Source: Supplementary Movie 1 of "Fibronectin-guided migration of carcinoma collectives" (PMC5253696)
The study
The authors plate human head and neck squamous carcinoma cells on the matrix left behind after cultured fibroblasts are removed (de-cellularized matrix), film them, and test which matrix proteins and cell-surface integrins affect their movement.

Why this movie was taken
It is part of the basic description of how the tumour cells behave on this matrix, with no blocking antibody or drug mentioned. The cells are CAL33, a human head and neck squamous carcinoma line, seeded 12 h before filming on fibrillar matrix made by TIFs (telomerase-immortalized human skin fibroblasts). Single panel, phase contrast, 10x objective; there is no fluorescent marker, so grey levels report only optical contrast. One image every 5 min, 73 frames; the printed clock runs from 00:00 to 06:00 (hours:minutes). A white scale bar is shown but its length is not given.

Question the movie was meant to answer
How do CAL33 cells move on a fibroblast-derived matrix, and how do the movements of individual cells relate to those of their neighbours over time?

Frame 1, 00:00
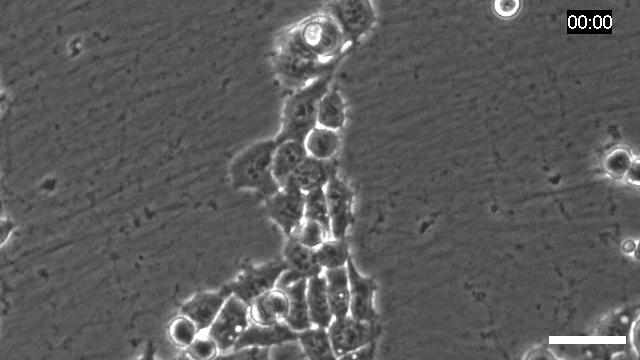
CAL33 cells are carcinoma cells that keep an epithelial habit, and here they sit as a cohesive island on the matrix left by fibroblasts. In other work such matrices are rich in fibronectin and collagen fibrils. Epithelial cells grip them through integrins linked to actin, push lamellipodia forward and pull with actomyosin, while cadherin junctions pass force between neighbours. The movie asks how these two attachments combine: whether each cell wanders on its own, or whether neighbours move together, and in what direction.

Twelve hours after seeding, the cells have attached and mostly joined into a strand a few cells wide that broadens into a sheet of closely packed, partly elongated cells. Fine, roughly parallel striations in the bare substrate probably reflect aligned fibrils, and they run across the strand's long axis, so cells leaving its sides could follow them. One flank cell has already spread a broad, thin, smoothly curved front onto free matrix while staying joined to its neighbours, which suggests a lamellipodium, though one frame cannot show motion. Several bright-rimmed round cells lie in or on the island, and a few lie apart; they may be dividing, loosely attached or dying. Collective movement is still untested.

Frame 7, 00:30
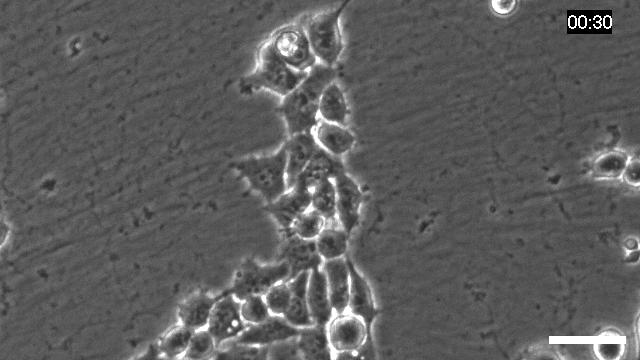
The island stays joined while its cells remodel their edges and some divide, so there is local shared movement but not yet a common direction. At the strand's end farthest from the sheet, the front cell and the one behind it shift together toward one flank, roughly along the striations, while the central cell below them does not follow. The front cell sends a ragged protrusion onto bare matrix in that direction, fitting traction along fibrils with junctions carrying its neighbour along.

Upper mid-strand cells drift the other way by about a third of a cell width. Among them, the earlier flank cell makes no advance: its smooth front sharpens into a pointed tip and concave sides, probably because actomyosin tension draws in the edge between adhesions. A compact cell on the opposite flank flattens and pushes outward.

In the sheet, one round cell cleaves in the first five minutes and leaves two daughters side by side, still among their neighbours. Another, previously flat, rounds up from about 00:20, probably entering mitosis. Some of the earlier round cells were therefore dividing, and others are now spreading, including one in the isolated pair.

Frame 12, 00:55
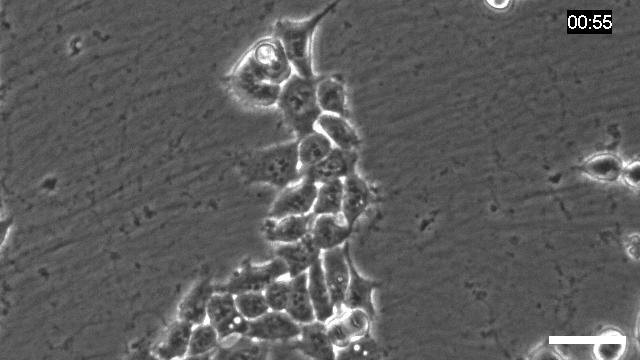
The cells at the strand's free end keep migrating as a linked group, and the direction seen earlier persists. The front cells shift by more than half a cell width toward the same flank, roughly along the striations. The central cell still stays put, and upper mid-strand cells keep drifting the opposite way by about a third of a cell width. The front cell's ragged protrusion gives way by 00:55 to a broad, smooth lamella. The neighbour behind follows but keeps a thin tail stretched backward along the fibrils, as expected if rear adhesions release slowly while contraction and junctional pull draw the body forward. Shared movement is thus regional, and the strand is beginning to shear between two groups moving in opposite directions.

The mid-strand flank cell spreads thinly again while its body recedes from the free matrix, so its protrusion is not productive. Just below, a formerly rounded cell flattens and points outward. One cell of the isolated pair tapers along the fibrils, suggesting that the matrix can orient cells outside the island.

The cell that rounded near 00:20 divides at about 00:55, confirming mitosis; its daughters remain in the sheet.

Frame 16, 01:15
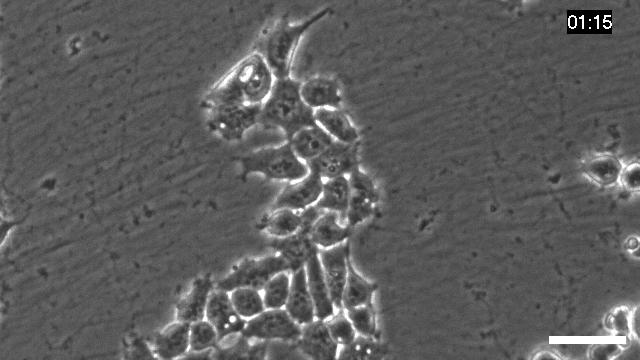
The migrating group at the strand's free end recruits neighbours and keeps going toward the same flank: the central cell, until now stationary, shifts with the front by about half a cell width. An upper rear-flank cell joins too and spreads a ragged margin, while the mid-strand cells just below stay nearly fixed, so the line between moving and static neighbours is sharp. Followers track the striations, but the front bends toward the sheet: its smooth lamella becomes ragged by 01:00, and by 01:05 protrusion concentrates on one corner, probably where adhesions held. The trailing tail slides forward slowly, still attached.

The mid-strand flank cell narrows and thickens behind concave edges without advancing, another spread-and-contract cycle, so free space alone does not produce migration.

The latest daughters flatten unequally, one before the other, and both are polygonal sheet cells by 01:15, showing quick reintegration. Outside this island, a cell that had rounded near the field's corner also divides at about 01:00. The tapered cell of the isolated pair becomes broader and blunter, so its alignment was transient and weak evidence for guidance by fibrils.

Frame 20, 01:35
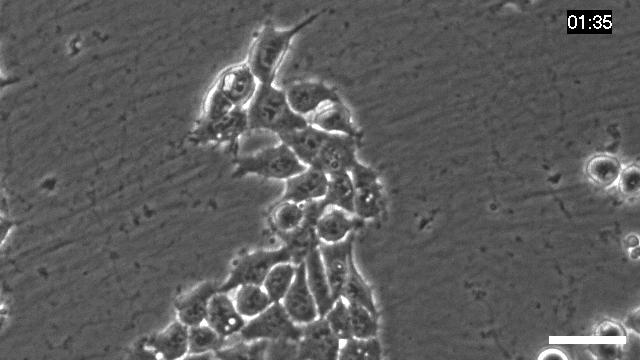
The group at the strand's free end keeps migrating toward the same flank, still linked, by about half a cell width, while mid-strand cells barely shift. Its front now takes hold of the matrix lower down, toward the sheet: by 01:25 the granular front cell tapers to a spiky corner roughly along the fibrils, which moves on ahead. By 01:35 the space between this cell and the stationary mid-strand flank cell is almost enclosed. The trailing cell's body advances while its tail tip scarcely moves, so the tail stays anchored under tension.

The upper rear-flank cell flattens and spreads a ragged margin away from the direction of travel, although its body moves with the group. This suggests junctional pull can override its own protrusion. A bright fold appears along the compact cell beside it by 01:30, probably a membrane ruffle; that cell does not travel with the group.

Two lower mid-strand cells and the once-tapered cell of the isolated pair round up; mitotic entry or weakened adhesion could explain this, and none has divided yet.

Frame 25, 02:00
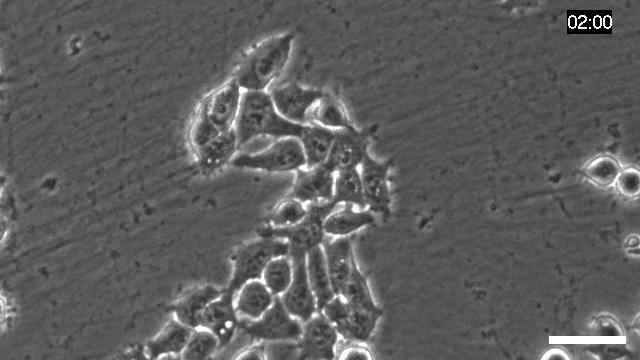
The linked group at the strand's free end is now turning: its front three cells shift by more than half a cell width, more toward the sheet than out along the striations, while the central cell behind them still follows the striations. Neighbours move together, but fibril direction alone does not explain their path. Junctional pull around the outer arc could contribute.

The trailing cell withdraws its long thin tail by 01:55, leaving a spindle-shaped cell that still has a short pointed rear at 02:00. Rear adhesions probably gave way partly under contraction. The front cell loses its spiky corner, and the front cells spread a smooth margin along the outer flank. A bright inclusion in the round-bodied cell behind the granular one fades, perhaps a vacuole or engulfed remains being cleared. The mid-strand flank cell stretches into a long point that seems to meet the front cell, closing the loop around the gap.

On the opposite flank, mid-strand cells extend ragged protrusions outward, and upper mid-strand bodies again shift that way, opposite to the group. One of the two rounded cells there flattens into a spindle and the other becomes oval, without dividing, so mitotic entry is unlikely. A cell at the sheet's lower edge rounds up from 01:50, possibly for mitosis.

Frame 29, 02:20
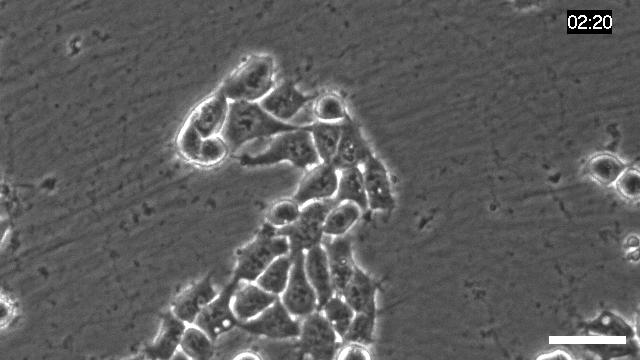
The linked group at the strand's free end keeps moving, but it is pulling itself together as much as advancing. The outer front cells shift by less than half a cell width, obliquely between the striations and the sheet, and the former trailing cell follows down the arc. Its pointed rear shortens until the cell is blunt by 02:20, probably as the last rear adhesions give way.

The granular front cell changes from ragged to smooth-edged by 02:10, then becomes a compact, thick body, with one smooth rim around it and its neighbours. Contraction probably now outweighs protrusion there. The mid-strand flank cell's tip separates from it as its body shifts away, so their contact was weak or transient. The upper mid-strand cells move the other way by about a quarter of a cell width, and the central cell stretches a narrow rear toward them, consistent with tension between groups moving in opposite directions.

The compact rear-flank cell rounds up and does not follow the group. On that flank, the mid-strand spindle becomes oval, so its outward extension failed. In the sheet, a rounded cell flattens without dividing.

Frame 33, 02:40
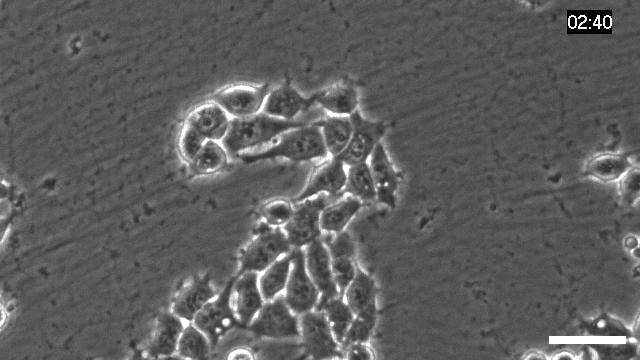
The group at the strand's free end has almost stopped advancing and is drawing tighter. The round-bodied front cell hardly shifts along the striations, while the former trailing cell moves inward by over half a cell width, mostly before 02:35, and turns from oblique to lying along the outer arc. With the leaders stalled, contraction and junctional pull probably draw it in, since it shows no clear leading protrusion. The central cell elongates beside the mid-strand flank cell, and the gap between them narrows to a slit. The granular front cell, still compact at the group's lowest point, flattens slightly by 02:40, with fine spikes on its lower margin, perhaps regaining grip.

Protrusion instead revives at the rear. The rounded rear-flank cell flattens from 02:35 without dividing, so mitosis is unlikely, and its neighbour puts out a spike. Below them, a previously smooth-edged flank cell pushes a pointed extension outward. Upper mid-strand cells move about a third of a cell width that way, opposite to the group's earlier path, so the stalled front is being stretched from behind as well as contracting.

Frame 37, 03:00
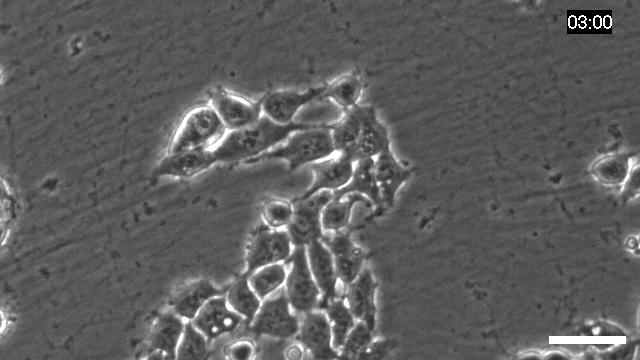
The granular front cell regains the lead at the strand's free end, but its neighbours have barely begun to follow. After contracting from 02:10, it grips the matrix with a spiky corner by 02:50, then stretches into a spindle. By 03:00 its body has advanced by about half a cell width roughly along the striations, without dividing. This fits renewed traction along fibrils after the contracted pause, and supports the earlier hint of regained grip. The thick pair behind it and the central cell shift much less, though the pair elongates toward the leader, probably under junctional pull.

Behind them the group is under opposing pulls. Upper mid-strand cells keep moving away from the leader. The rear-flank cell becomes compact and moves slightly away from the front, and an opening widens between it and its neighbours, bridged by thin processes. Below, a flank cell extends its outward point, while a mid-strand cell rounds as a crescent-shaped gap opens beside it. Junctions hold at narrow contacts, so the cells stay linked without sharing one direction.

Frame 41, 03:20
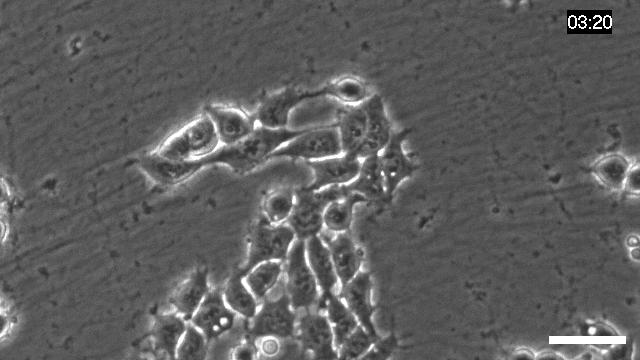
The granular leader at the strand's free end now has followers, so shared movement resumes at the front. It advances by about half a cell width roughly along the striations, and by 03:10 its narrow tip has broadened into a ragged lamella, probably making new integrin adhesions over a wider area. The thick pair stretches and slides down beside it by up to a similar distance, with its rim still bright. The former trailing cell also shifts, more inward than along the fibrils, so junctional pull probably contributes to its path. The central cell barely moves along the chain, and upper mid-strand cells still edge away from the leader.

The mid-strand flank cell shortens its long thin process, leaving the advance to the front cells. At the rear, the rounded flank cell stays behind as an oval body, held to its follower side by a thin strand beside the persistent opening.

Lower in the strand, the curved process around the crescent gap withdraws as the enclosed cell rounds. The other rounded mid-strand cell extends a thin veil and spreads slightly without dividing, suggesting renewed attachment.

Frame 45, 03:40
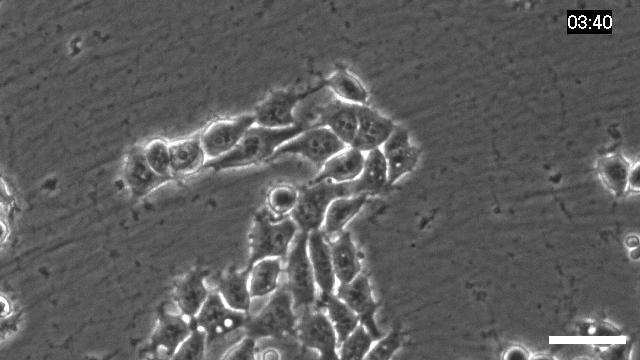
The front of the strand is now migrating as a chain, with the shared direction along the fibrils restored. The leader's body advances by more than half a cell width and broadens behind a ragged lamella. Behind it, the bright-rimmed body separates by 03:30 into two compact cells in file, without obvious mitotic rounding, so they were probably already two tightly packed cells. The former trailing cell slides inward and joins the line, elongating by 03:40. The central cell barely moves, so traction at the tip and junctional pull probably stretch the group into single file.

At the rear, the oval flank cell spreads into a pointed shape, still tethered to the follower side, and thin processes begin to cover the opening from 03:35. Junctional contact there is being rebuilt, although the cell does not follow.

In mid-strand, one rounded cell elongates outward without dividing. On the inner flank, another loses its veil and rounds up, so its attachment was temporary; mitosis or loosening remain possible.

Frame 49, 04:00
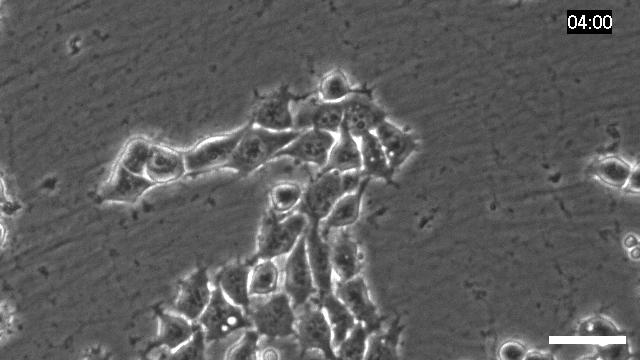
The chain is still migrating along the fibrils, and cells behind it now follow: upper mid-strand cells, which had drifted away from the leader for over three hours, shift toward it by about half a cell width, as does the rear-flank cell. Pull through the junctions probably now exceeds their own outward traction.

The front has changed from single file to two cells side by side. The second cell pushes a ragged margin onto the outer matrix by 03:50 and draws level with the leader, while the cell behind them advances by over half a cell width. The former trailing cell stretches inward after them and the central cell hardly moves. The leader's broad margin narrows to one pointed corner by 03:50, and the front gains a smooth, bright rim by 04:00; as at 02:10, contraction may be overtaking protrusion.

At the rear, a cell below the opening sends a lamella forward and reaches the cell ahead, restoring broad contact. The tethered flank cell rounds up between thin processes, probably because its adhesions are weakening.

In mid-strand, an oval cell turns into a wedge from 03:55, its point inserted between neighbours, showing that contacts remodel without the strand breaking. The rounded inner-flank cell has not divided, leaving its cause open.

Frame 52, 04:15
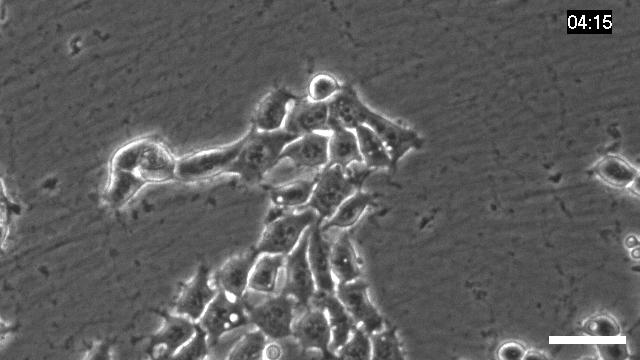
The chain has stalled at its front and is contracting while cells behind it close up. The leader narrows and its tip draws back slightly, and the second cell arches above it rather than advancing. The cell behind them moves up by only a fraction of a cell width, so the three fold into a compact hook with a continuous bright rim. This supports the earlier suspicion that contraction was overtaking protrusion. The former trailing cell remains stretched behind them, still under tension.

The rounded inner-flank cell flattens by 04:10 without dividing, which makes mitosis unlikely. It elongates, probably with a thin lamella toward the cells above, and the open bay becomes nearly enclosed, tightening the link between the chain and mid-strand.

At the rear, the upper mid-strand cells and the tethered flank cell shift toward the chain by nearly half a cell width in fifteen minutes, so shared movement has passed from the front to the followers. The tethered cell becomes smaller and brighter, consistent with weakening adhesion. An upper follower replaces its ragged margin with a smoother, rounded one, whereas the rearmost cell keeps a pointed tip facing away from the leader.

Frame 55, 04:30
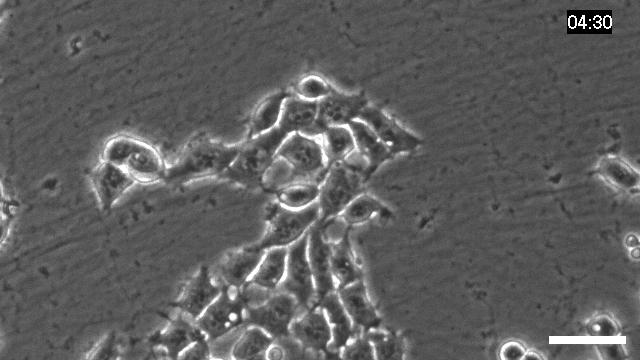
The chain is loosening its contracted hook, as the leader regains grip while the two cells behind it stay thick. The leader fans out a ragged margin by 04:25 and becomes a flat triangle with a pointed tip by 04:30, its body shifting forward by only a fraction of a cell width. The pair behind moves with it but packs into a bright-rimmed oval. The former trailing cell, long a stretched link, loses its bright edge and spreads a ragged lamella onto outer matrix. Its link to the pair narrows to a neck, so it probably now bears more load through its own adhesions.

At the rear, upper mid-strand followers and the tethered flank cell keep shifting toward the chain. The tethered cell flattens and darkens without dividing, so its earlier rounding was not progressive detachment. The rearmost cell keeps its opposing tip.

In mid-strand, contacts open in places: a small bright-edged gap is enclosed beside the wedge-shaped cell by 04:25, and that cell sends a spiky process outward onto bare matrix, so its pull away from its neighbours may have parted them. The inner-flank cell becomes oval again, so its flattening was brief.

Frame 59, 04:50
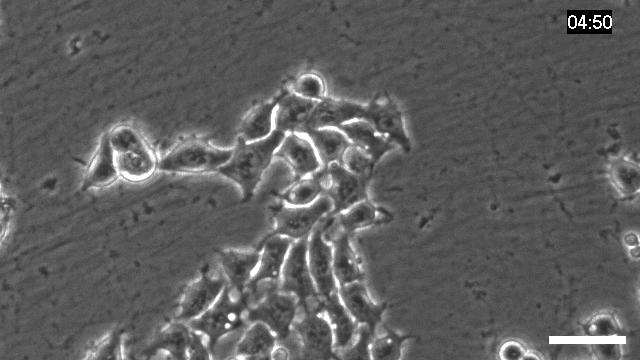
The chain is stretching again, with tension shared along its length while it creeps forward. The leader advances by a fraction of a cell width and narrows into a long triangle, its tip reaching farther onto bare matrix, but its body veers off the fibril axis, away from the sheet. The thick pair does not spread; it shifts slightly and swings across the chain, probably because it is poorly anchored and turned by pull from its neighbours. The former trailing cell narrows toward a spindle but keeps a thin ragged fringe on the outer matrix, so part of its own grip persists.

The central cell now moves a little too. It draws a point toward the sheet from 04:40, and the nearly enclosed bay opens to bare matrix by 04:50, so the earlier closure was not stable. Tension probably overcame thin contacts there.

At the rear, upper followers still edge toward the chain. The opposing cell's tip withdraws by about half a cell width and the cell becomes a broad, spiky-edged fan, still protruding away from the leader. A small outer-flank cell rounds up, with no division.

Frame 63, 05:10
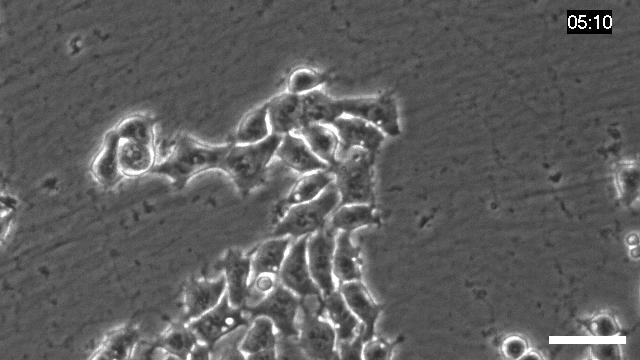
The chain has stopped advancing, and its front is contracting while the link behind it regains more of its own grip. The leader loses its long tip, mostly after 05:00, and folds as a compact, smooth-edged cell against the thick pair. The pair keeps turning in place, its outer cell swinging back above the round-bodied one. The former trailing cell spreads further from its ragged fringe: by 05:00 it has pointed corners on its inner side and an irregular protrusion beside the pair. With concave edges between these points and a broader junction to the central cell, it probably carries load through new adhesions.

In mid-strand, two inner-flank cells lengthen obliquely, roughly along the fibrils, while an outer-flank cell flattens. They stay in place, so aligned shape does not mean migration. Above them, the upper followers still edge toward the stalled chain, by about a third of a cell width.

At the rear, the opposing cell draws in its pointed corner and its body begins to shift the same way. The small rounded flank cell flattens into a teardrop by 05:10 without dividing, so mitosis is unlikely.

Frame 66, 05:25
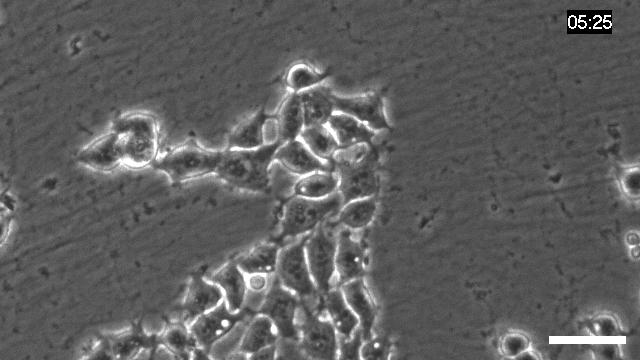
The chain's front regains its grip, but only the leader protrudes, so pull is renewed without shared advance along the fibrils. Still folded against the thick pair until 05:15, the leader swings outward with fine spikes by 05:20 and becomes a cone tapering roughly along the fibrils by 05:25. Its tip gains a fraction of a cell width, probably as new adhesions hold. The bodies of leader and pair meanwhile shift together across the fibrils, away from the sheet, by about a third of a cell width. The pair stays thick and the bright border between its two cells partly fades, suggesting closer apposition or overlap.

Behind them, the former trailing cell loses its protrusion beside the pair and narrows into a spindle. The central cell draws in its free point and spreads its lower corner toward the strand, nearly closing the bay again and perhaps anchoring the chain's base. The upper followers stop edging forward.

On the outer side, a bright slit between a follower and its neighbour opens into an oval gap from 05:20, probably junctions yielding locally under tension while contacts around it hold. One elongated inner-flank cell becomes oval, so its alignment was brief. The rear opposing cell retracts slightly.

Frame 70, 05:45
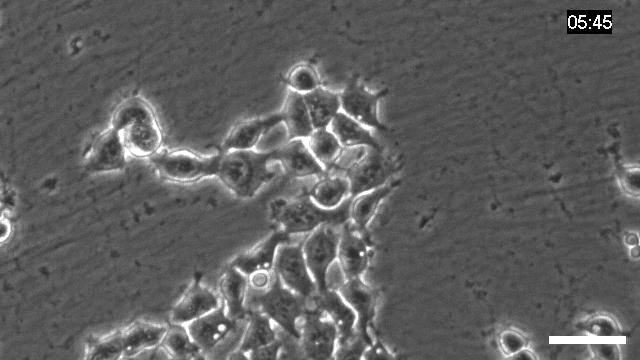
The chain stays linked but has lost its single direction at the front, where cells now pull apart across the fibrils. The leader's long tip draws back by 05:35, so its renewed grip was brief, and by 05:45 it has spread into a triangle facing the sheet. Meanwhile the outer cell of the thick pair puts out a pointed corner at 05:35, then rounds behind a smooth rim as the pair shifts the opposite way. Competing adhesions around a shared junction probably turn this cluster rather than advance it.

The former trailing cell shortens between narrow necks. The central cell pulls its lower corner off the strand side and rounds up, reopening the bay, so its anchorage there did not last. The oval gap beside the follower enlarges as that cell stretches, but its thin bridge thickens by 05:40, suggesting the remaining junction is reinforced under load.

In mid-strand, the oval cell rounds up, possibly for mitosis, and an outer-flank cell extends a point along the fibrils, away from the chain.

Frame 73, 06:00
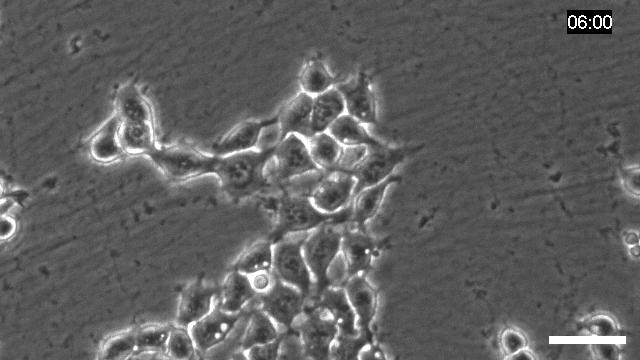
The strand ends the movie linked but without a common direction, as adhesion and contraction keep trading places between neighbours. The leader loses its triangular spread and rounds into a bright-rimmed teardrop with a thin process. Meanwhile the outer cell of the thick pair extends a ragged tip across the fibrils and flattens from 05:55, so traction probably passes to it. The former trailing cell lengthens between the pair and the central cell, consistent with pull along the chain.

The central cell spreads its lower side again and by 06:00 appears to meet the strand, nearly closing the bay. The follower's oval gap shrinks, suggesting contacts are recovering. The rounded mid-strand cell elongates without dividing, making mitosis unlikely. On the outer flank, a cell lengthens its point away from the chain, while the rear opposing cell narrows.

Over six hours, neighbours moved together in bouts, often along fibrils. Junctions probably kept them linked, but shared direction was local and temporary.

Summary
CAL33 cells grip fibroblast-derived matrix through adhesions, probably integrin-based, while cell-cell junctions, probably cadherin-based, keep them linked. The strand showed how these attachments compete. From 00:30 to 01:35, linked cells at its free end moved toward one flank, roughly along the matrix striations, and recruited neighbours after 00:55. Upper mid-strand cells meanwhile moved the opposite way, by about two cell widths before 03:20, so the strand sheared and stretched. The group turned toward the sheet near 02:00, then stalled and drew tighter by 02:40. The granular cell that had led before contracting regained the lead at 03:00. Followers joined, forming a chain along the fibrils by 03:40 and two cells abreast at the front by 04:00. The upper mid-strand cells then reversed and followed, again by about two cell widths, until 05:10, even as the front contracted at 04:15 and crept forward until 04:50. By 06:00 the chain was still linked but its front cells pulled in different directions. Other cells rounded, spread and rearranged in place, and gaps opened and partly closed. Two divisions, in the first five minutes and near 00:55, left daughters within the sheet; a third, near 01:00, was outside the island. Adhesion, contraction and junctional pull probably alternated in control.

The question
Partly answered. These cells move mainly as linked neighbours, in bouts of protrusion, traction and contraction. Frames from 00:30 to 01:35 and from 03:20 to 04:00 show front neighbours advancing together, often along the striations. Frames at 02:40, 04:15 and 05:10 show front stalls, and those from 05:45 to 06:00 show front cells diverging. Shared direction is therefore local and temporary: for over three hours front and upper mid-strand formed two groups moving oppositely, then the second followed the first while lower mid-strand stayed nearly static. In the companion film with αvβ6-blocking antibody, cells progressively round up, consistent with grip through that integrin, which is raised in oral squamous carcinoma [PMC2376166]. The movie cannot measure how far correlation extends without tracking more islands. It lacks a control matrix and labels for fibrils, integrins or junctions, so guidance and force transmission remain inferred.

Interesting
First, the front cell spread and contracted repeatedly, and the same granular cell that led before 02:00 became compact and then led again at 03:00. Leadership may depend on current grip, or this cell may keep a leader bias through its pauses; in a lung cancer line, isolated leader cells are phenotypically stable [PMC5437311]. Its return is clear, the cause uncertain; imaging labelled paxillin and myosin with traction force microscopy would test it.

Second, several cells rounded and flattened again without dividing, including the tethered rear-flank cell (03:20 to 04:30). This may reflect reversible adhesion loss or high contractility. I am confident about the shape changes, less so about mechanism. A histone reporter would identify mitosis, and mild myosin inhibition would test contractility.

Third, the chain extended along the fibrils toward one flank while upper mid-strand cells moved the other way, then turned to follow. Fibrils may set an axis, while junctional pull and chance select the direction. The reversal began near 03:30, as the chain became fully stretched, so a tug-of-war won by the front is a possible cause. One strand makes this tentative; tracking many islands on aligned and disordered matrix, with or without E-cadherin blockade, would test it.

